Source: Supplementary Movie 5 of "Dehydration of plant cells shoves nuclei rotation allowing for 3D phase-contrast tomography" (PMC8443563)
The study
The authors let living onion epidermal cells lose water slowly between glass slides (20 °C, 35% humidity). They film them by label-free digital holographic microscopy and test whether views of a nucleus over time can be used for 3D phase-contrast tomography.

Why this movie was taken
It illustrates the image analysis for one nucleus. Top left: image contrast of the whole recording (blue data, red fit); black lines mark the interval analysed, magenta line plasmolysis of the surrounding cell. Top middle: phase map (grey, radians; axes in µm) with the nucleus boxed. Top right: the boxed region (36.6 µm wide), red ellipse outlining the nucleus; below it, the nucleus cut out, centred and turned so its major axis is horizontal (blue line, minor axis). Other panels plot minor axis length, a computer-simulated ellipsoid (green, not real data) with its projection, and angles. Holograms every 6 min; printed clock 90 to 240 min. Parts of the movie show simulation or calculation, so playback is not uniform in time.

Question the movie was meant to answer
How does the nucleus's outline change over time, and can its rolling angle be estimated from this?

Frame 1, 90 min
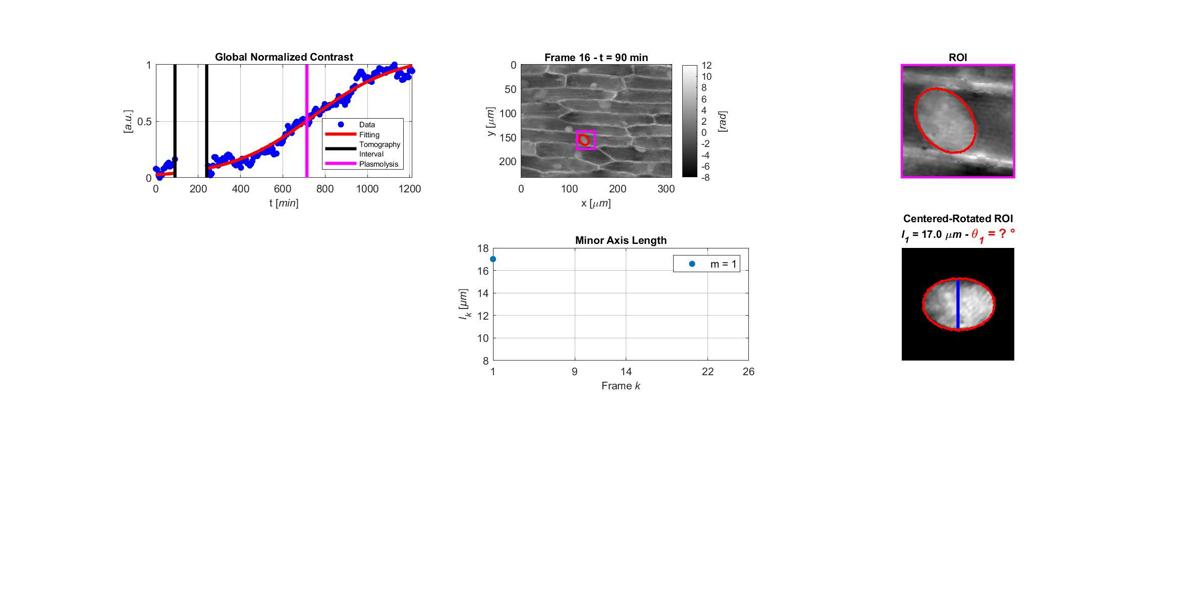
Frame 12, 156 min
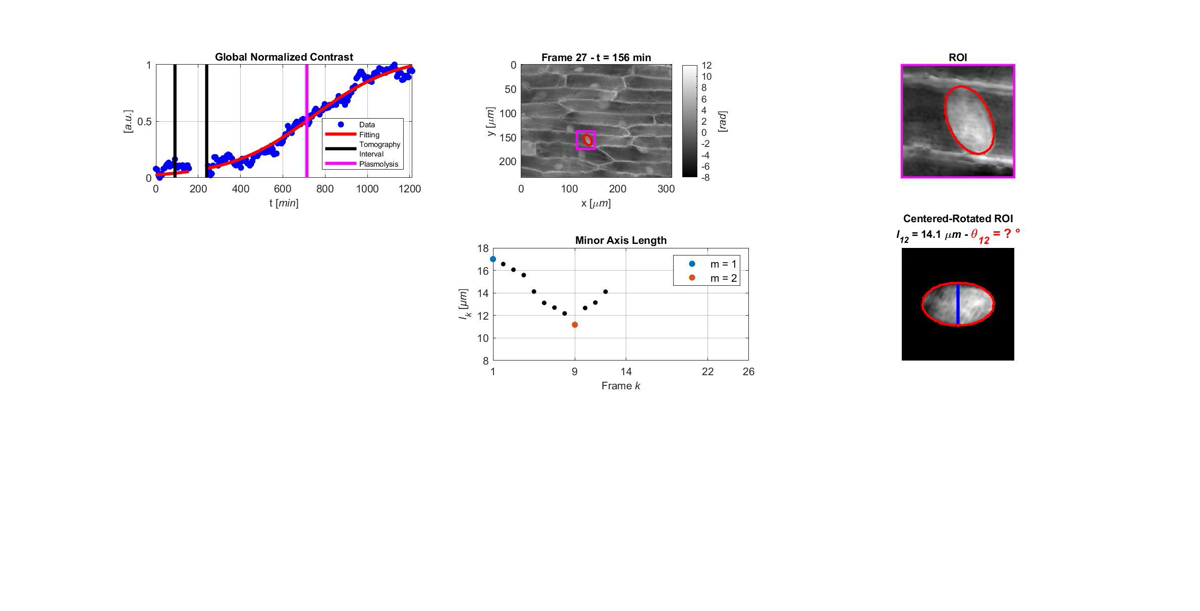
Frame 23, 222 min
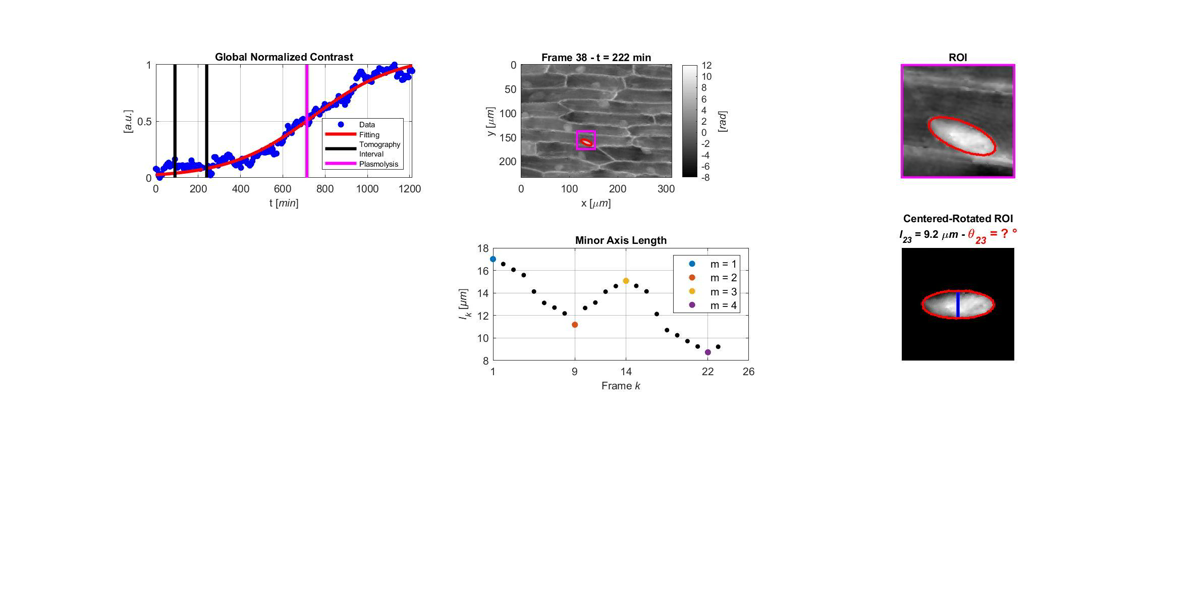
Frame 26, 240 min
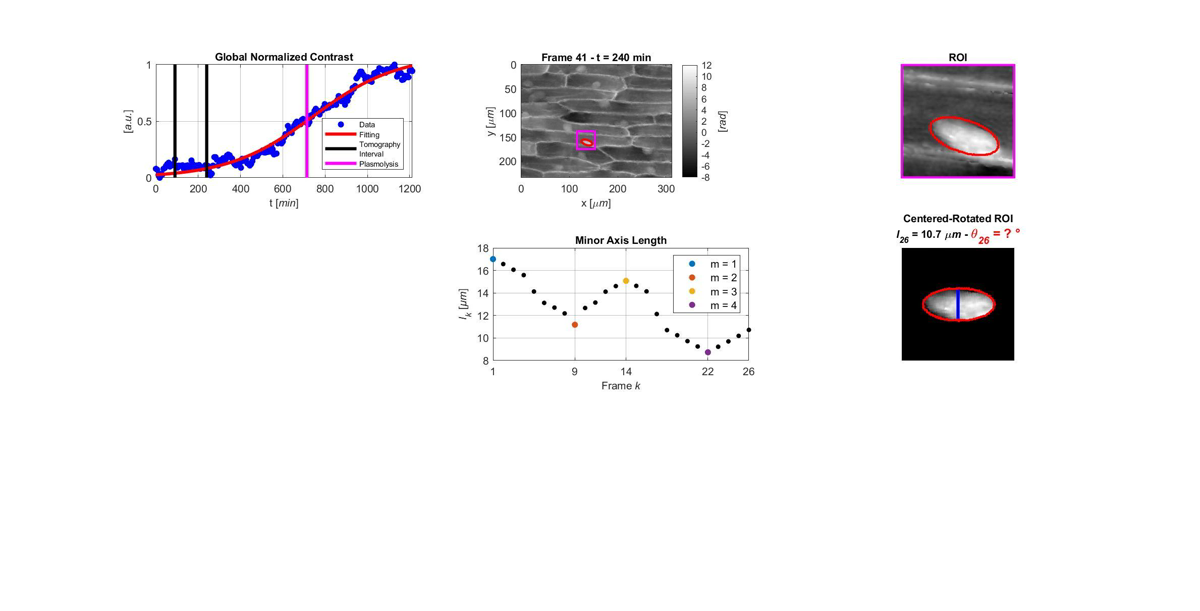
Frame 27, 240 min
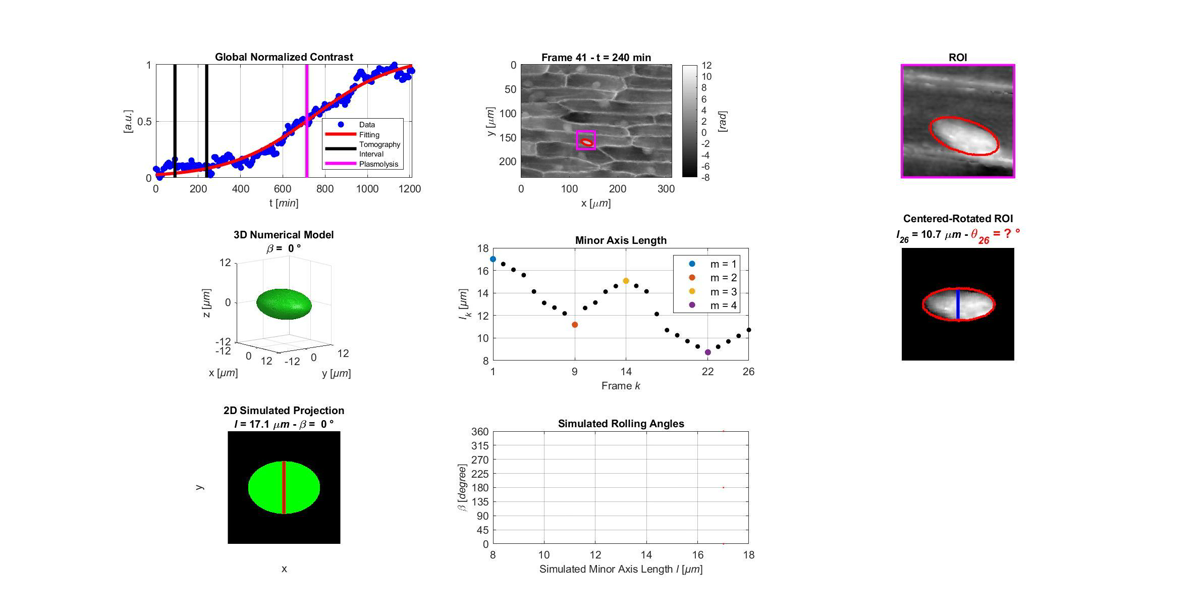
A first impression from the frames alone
The internal pattern of the nucleus breaks abruptly between 180 and 186 min. Seen: my notes record the sharpest change of view in the recording here, although width falls only from 14.1 to 12.1 µm and the assigned roll is about 15°. The earlier pattern had persisted for about an hour. Inference: the nucleus may have flipped, tilted end-over-end or turned much more than its outline shows, or its chromatin and nucleoli may have shifted under mechanical load as it was pulled. Any of these would break the assumption of a rigid body rolling about one axis and would mean that views before and after may not belong in one tomogram.

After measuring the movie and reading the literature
Nucleus view changes abruptly as it pivots
In one nucleus of a drying onion cell, the fine pattern seen through it changed abruptly once within six minutes as it swung toward the side wall, more than the assigned 15-degree roll usually gives in a simple simulation; the cause (further turning, tilting, or shifting nearby cytoplasm or nuclear content) was not tested directly.

The decisive test, fitting a rigid rotation of the tomogram to the later views, could not be run: the volume is not supplied. Everything below concerns one nucleus in one recording.

During slow drying this nucleus swings from lying across its cell to lying along the side wall. The first reader noted a break in its internal pattern between 180 and 186 min. I confirm it. After centring, alignment and scaling, successive views correlate at 0.62-0.74 from k6 to k16 and 0.70-0.84 after k17, but 0.37 across this step, the lowest of 25. Views further either side also fail to match, so it is not one bad frame. Walls and whole field change no more than usual. It is not the only sharp step: 4-5 and 5-6 reach 0.43 and 0.42.

The nucleus pivots 15 degrees in plane and moves about 1.7 um at that moment. Pivoting alone does not break the pattern: the next step has another 10 degrees and correlates at 0.79. From 15 to 16 the texture follows the nucleus (0.74-0.75), not the walls (0.28).

Is the change too large for the assigned roll? In a simulated rigid ellipsoid a 14-degree roll falls to 0.37 in 0 of 72 runs at noise levels like the neighbouring steps, and 2 of 36 at a higher one. Adding a 25-degree tilt, or a much larger turn, fits better. Against this, the same model also misses two earlier steps, so it may underestimate ordinary loss, and the outline's major axis shows no tilt.

Texture contradicts the assigned angles more firmly elsewhere. Views k13 and k15, assigned 143 and 217 degrees, correlate at 0.75; none of 108 simulated 74-degree turns reaches that. Inference: the nucleus rolled back there.

Extra 3D turning is therefore the leading cause, about even odds. Cytoplasm carried over the nucleus, segmentation or noise, and true internal rearrangement remain open, because phase sums through the whole cell and there is no marker. Flips do no better; the mask holds somewhat more dim pixels at k17.

The paper assumes one in-plane axis and justifies it by outline. Its Fig. 4 shows three views and Fig. 5 one tomogram spanning the break; Figs 1 and 3 do not bear on texture. Phase-map similarity is already used in flow tomography (PMC9406712). The new part is methodological and limited to this nucleus: its views probably should not be combined with the published angles.

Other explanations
1. Perinuclear cytoplasm or organelles carried with the nucleus, then rearranged at the pivot, about 20%. For: phase sums through the whole cell; ROI background dims (gray 68 to 49). Against: nothing decisive; not testable here.
2. Small rigid roll plus segmentation, autoscale or noise, about 17%. For: dim pixels inside the mask 19.1% at k17 vs 14.7% at k16 (range 10-19% in k10-22); two earlier small-roll steps fall almost as low; 2 of 36 noisy simulated runs reach 0.37. Against: k17 matches later views well; free affine fitting gives 0.61, inside the range for unrelated views (0.42-0.63), vs 0.80 for 15-16 and 0.84 for 17-18.
3. Internal rearrangement of chromatin or nucleolus, about 10%. For: compatible with a lasting change. Against: no marker; geometry may suffice.
4. Static wall/fringe overlay, focus or stage jump, under 3%. Against: wall-frame correlation 0.21 (0.33 with free shift) at 16-17; background unchanged.
5. Mirror view or end-for-end flip, low: 0.14-0.28 vs 0.41 unflipped.

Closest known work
Nearest, opened: PMC8443563 (source). Same nucleus; angles from width only; no view-consistency check found. 
PMC9406712 (opened): flow tomography finds the 360 deg frame by similarity of phase maps, citing a phase-similarity rolling-angle method, and notes deformation may reduce similarity. Same idea as my check; differs in being cells in flow with no reported mid-series break. 
PMC4911103 (opened): Arabidopsis nuclei move to side walls under blue light with actin and attached plastids. Same destination; light-driven, no interior view or rolling in passages read. 
PMC11574006 and PMC5578935 (abstracts only): chromatin deformation in squeezed animal nuclei; review of plant nuclear mechanosensing. 
What is left as new: only the measured break at 180-186 min in this nucleus and the evidence that its width-derived angles disagree with its texture. The checking method is not new.

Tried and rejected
Rejected: fixed lab-frame overlay, stage/refocus jump, single bad frame, mirror and end-for-end flips, simple affine warp. Failed and discarded: independent edge-based major-axis measurement. Not possible: rotation fit to the tomogram; texture test in other movies. Uninformative: the authors' 180-degree pairs give flipped matches of only 0.18-0.36, no better than unflipped 0.33-0.49, which goes against the assigned angles but could also come from overlying cytoplasm. Against my reading: steps 4-5 and 5-6 also fall outside the rigid model.

